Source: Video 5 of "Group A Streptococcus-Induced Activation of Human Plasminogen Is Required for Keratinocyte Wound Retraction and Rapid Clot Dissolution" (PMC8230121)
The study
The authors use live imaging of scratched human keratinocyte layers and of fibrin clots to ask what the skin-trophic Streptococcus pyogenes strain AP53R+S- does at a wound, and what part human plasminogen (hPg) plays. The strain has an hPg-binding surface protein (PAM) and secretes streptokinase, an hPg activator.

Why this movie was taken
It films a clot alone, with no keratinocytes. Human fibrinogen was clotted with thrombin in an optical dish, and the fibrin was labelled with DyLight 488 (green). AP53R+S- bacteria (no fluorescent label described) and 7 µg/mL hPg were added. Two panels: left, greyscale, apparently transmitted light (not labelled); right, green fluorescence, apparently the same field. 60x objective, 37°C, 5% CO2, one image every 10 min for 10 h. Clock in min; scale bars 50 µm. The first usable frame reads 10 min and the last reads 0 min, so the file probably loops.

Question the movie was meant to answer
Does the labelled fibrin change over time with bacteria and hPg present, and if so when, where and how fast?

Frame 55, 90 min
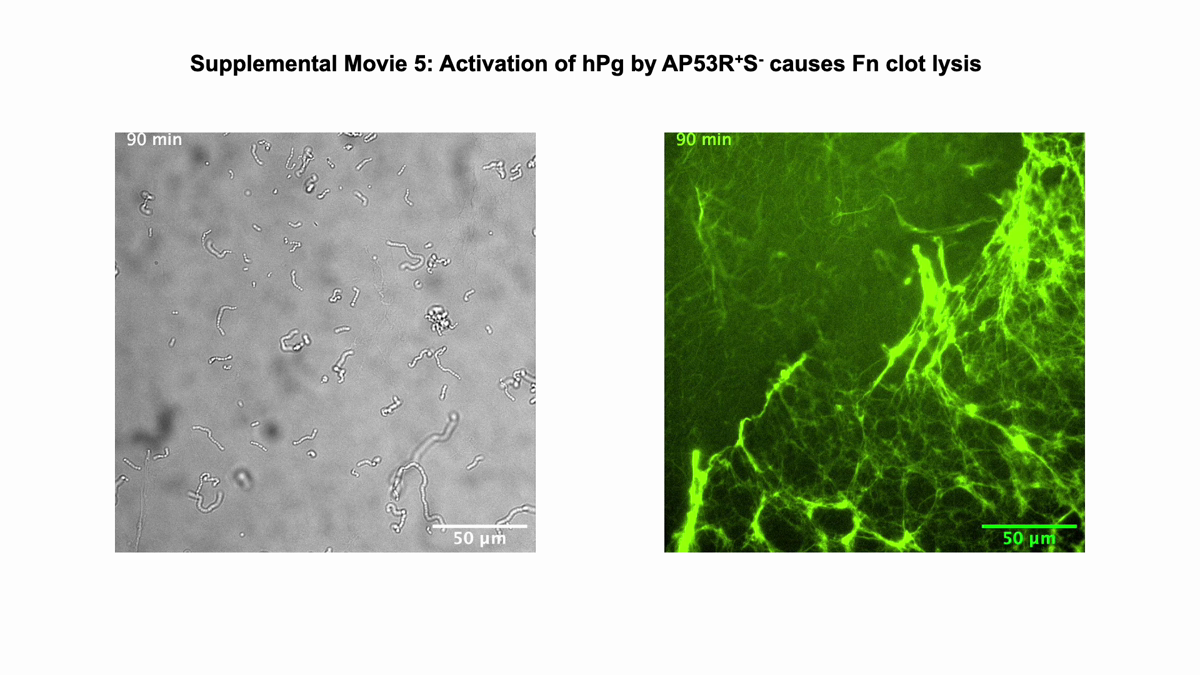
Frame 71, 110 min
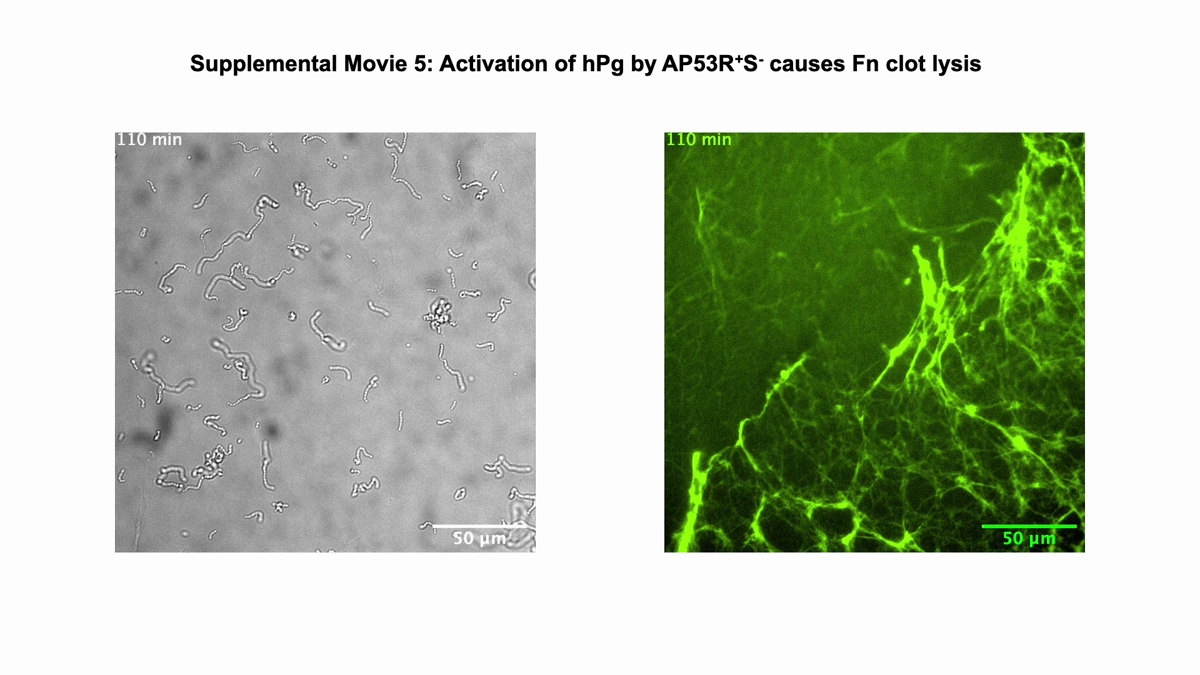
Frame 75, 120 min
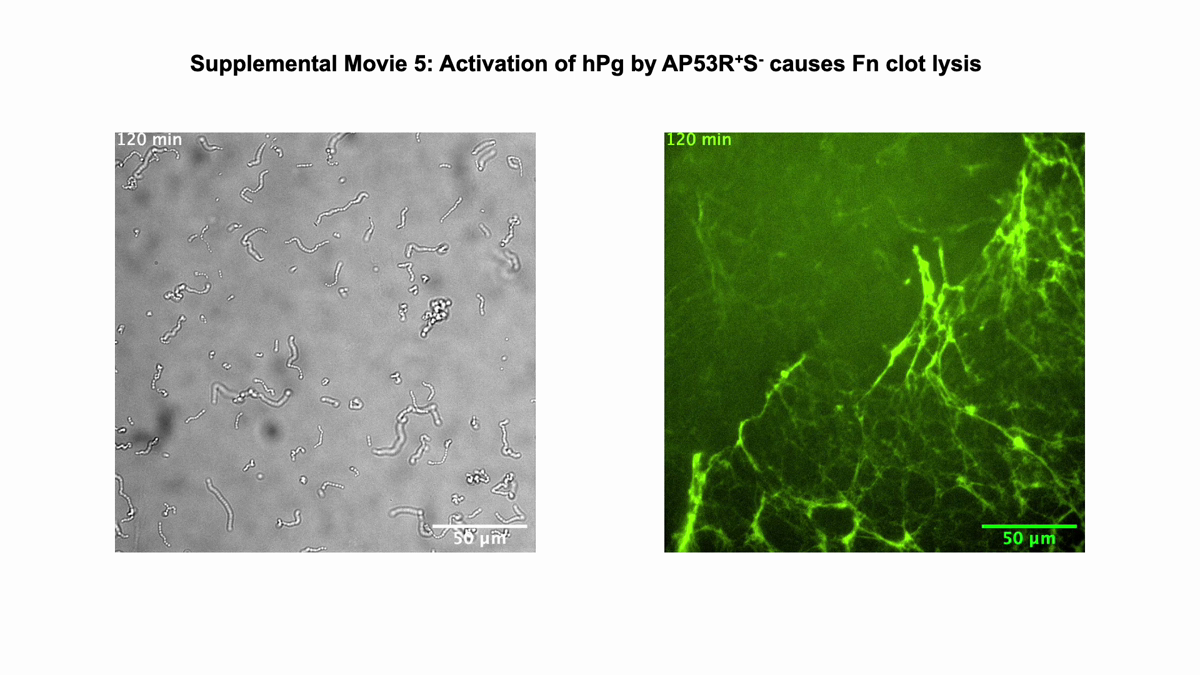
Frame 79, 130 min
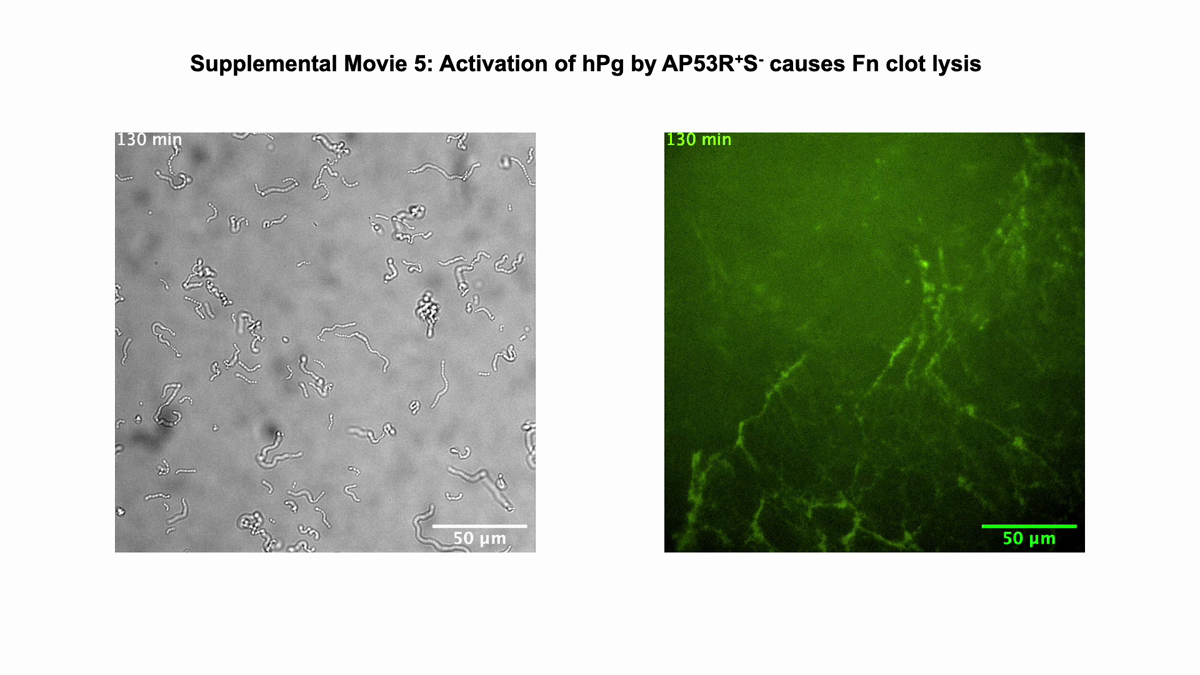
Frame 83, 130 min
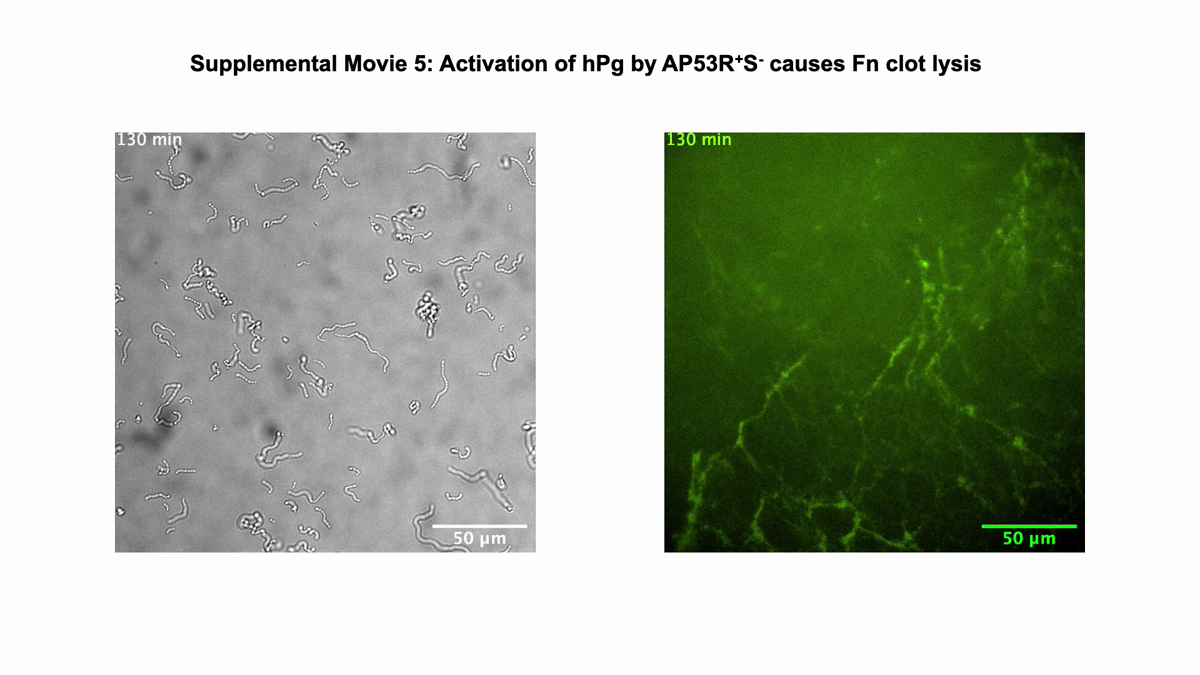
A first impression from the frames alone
Switch-like, field-wide lysis after a long lag. Seen: bundles, pores and border keep their architecture to about 100 min. They then thin at 110-120 min, are beaded remnants at 130 min, and are nearly gone at 140-150 min. No front crosses the field. Established: partly cut fibrin exposes lysines that bind more plasminogen, and streptokinase needs time to accumulate. Inference: plasmin crosses a threshold throughout the mesh almost at once, so the delay may be set by a diffusible activator and feedback rather than by local bacterial contact. Bacterial number before lysis rises much more gradually than the fibrin falls.

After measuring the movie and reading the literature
Clot collapses suddenly after two hours
In one filmed field, a labelled fibrin clot exposed to Streptococcus and human plasminogen kept its architecture for about 100 minutes and then vanished within about 30-40 minutes, a sudden loss the authors already plot and describe; the movie samples too slowly to show whether it goes all at once or as a fast front.

What cannot be settled comes first: nothing in these movies measures plasmin, varies dose or blocks lysine binding, so the proposed threshold and feedback are untested.

What is seen is solid but already published. One clot, bathed with plasminogen and this streptococcus, holds its architecture for about 100 minutes and then goes. In 25 of 25 tiles structure is above 0.6 of its starting level at 80 min and below 0.3 at 140 min. Fibre signal is 0.80 of its early value at 100 min, 0.42 at 120 and 0.13 at 130. Bundles thin, bead in place, then vanish, and focus holds. The clot-in-wound movie does the same between 90 and 110 min (13 of 13 clot tiles), and neither control collapses (0 of 25 tiles each). The no-plasminogen control is not perfectly still: its dim threads lose about half their contrast from 130 to 190 min while the bright ones persist.

Two parts of the observation need trimming. The lag is not flat: fine fibres lose about 30% between 10 and 90 min. One analysis found similar loss in both controls, another found the streptokinase-null clot flat and the pattern changing more in this movie. Slow early cutting is therefore possible. And 'no front' is not established. All tiles reach half loss at 113-125 min, about one sampling interval. Published streptokinase fronts, at about 44 µm/min, would cross this 220 µm field in about 5 min, and the wound movie loses its free edge first and its keratinocyte-side rim last.

Fractional loss rises about 20-fold in 30 min while bacterial coverage doubles in about 52 min, so lysis is not simply proportional to bacteria. Fibre near bacteria does not vanish significantly faster in 6 of 6 intervals, though only a large effect would be caught. Feedback and cooperative fibre failure predict the same curve. Bacteria were pre-incubated with plasminogen for an hour, so the clock's zero is not the start of exposure.

Figure 8C plots the drop, and the text calls it sudden, precipitous and highly coordinated. The same group later reported longer delays for bacteria embedded in fibrin, and tPA modelling shows weakly binding activators can dissolve a clot throughout. A modest question remains: is activation around live bacteria local, as the authors write, or field-wide? Imaging every minute with a plasmin reporter, with and without a lysine analogue, would answer it.

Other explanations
1. Cooperative fibre failure without plasmin feedback. For: bundles thin and bead in place before vanishing; the Movie 5 pattern already changes in the lag (correlation 0.83 at 90 min), as slow cutting would give. Against: nothing measured. About 45% as main source of steepness; not separable from feedback.
2. A fast front crossing within one interval. For: streptokinase fronts of 44±3 µm/min in plasma (PMC5501595) would cross 220 µm in about 5 min; about 10-min ordering in the field; ordered loss in Movie 7. Against: the order in Movie 5 is patchy, not a clean sweep. About 35%.
3. Detachment of a clot weakened elsewhere. For: abrupt; upper-left haze falls from 101 (120 min) to 63 (150 min). Against: fibres bead in place with at most about 1.6 px drift. About 10% as main cause.
4. Bleaching, focus loss or display scaling. For the collapse: about 2% (0 of 50 control tiles collapse; focus held; Fig. 8C shows the same drop). For the slow decline before 100 min: about 40%, since controls give mixed answers.
5. Lysis simply proportional to bacterial number. Against: loss accelerates far faster than coverage. About 10%.

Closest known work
Nearest: PMC8230121 (source, opened): same experiment, same delayed sudden loss already plotted. Left as new: only the spatial timing (25 of 25 tiles within 12 min) and a weak negative contact test, both from one field.
PMC11792473 (same group 2025, opened, passages): AP53 enmeshed in fibrin; lysis at about 6 h, or about 4.5 h with plasminogen pre-bound, none without streptokinase, no appreciable growth meanwhile. Same delay then rapid lysis; bacteria are inside the clot, and timing is tied to plasminogen access.
PMC5547096 (opened, passages): tPA lysis is front-like; in the model a weakly binding activator diffuses in and degrades fibres throughout. Same uniform-versus-front question; no bacteria.
PMC5501595 (opened, passages): streptokinase lysis fronts 44±3 µm/min in clotting plasma.
PMC5268773 (opened, passages): GAS M1 streptokinase in purified fibrin, lysine analogue interferes; bulk assay.
PMC12660259 (opened, passages): log-phase GAS lyse plasma clots within 30 min; tranexamic acid, a lysine analogue, blocks it; bulk assay, other strain.
PMC4340865: abstract opening seen only, not used.

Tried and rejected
Half-time regression on position and brightness (R2 0.04) found no simple sweep; unsaturated brightness bands share a median near 116 min, and the later half-time of pixels above 250 (124.7 min) is what saturation would give. Bacterial contact test with toroidal shifts and injected controls: no effect, limited power. My first conclusion that the early decline is the same in controls was dropped after a second mask gave a flat Movie 10. Controls cannot be compared in absolute brightness because display scaling and clot form differ. Fig. 8C values are eye readings. Videos 1-4, 8 and 9 not opened: titles describe keratinocyte wounds.

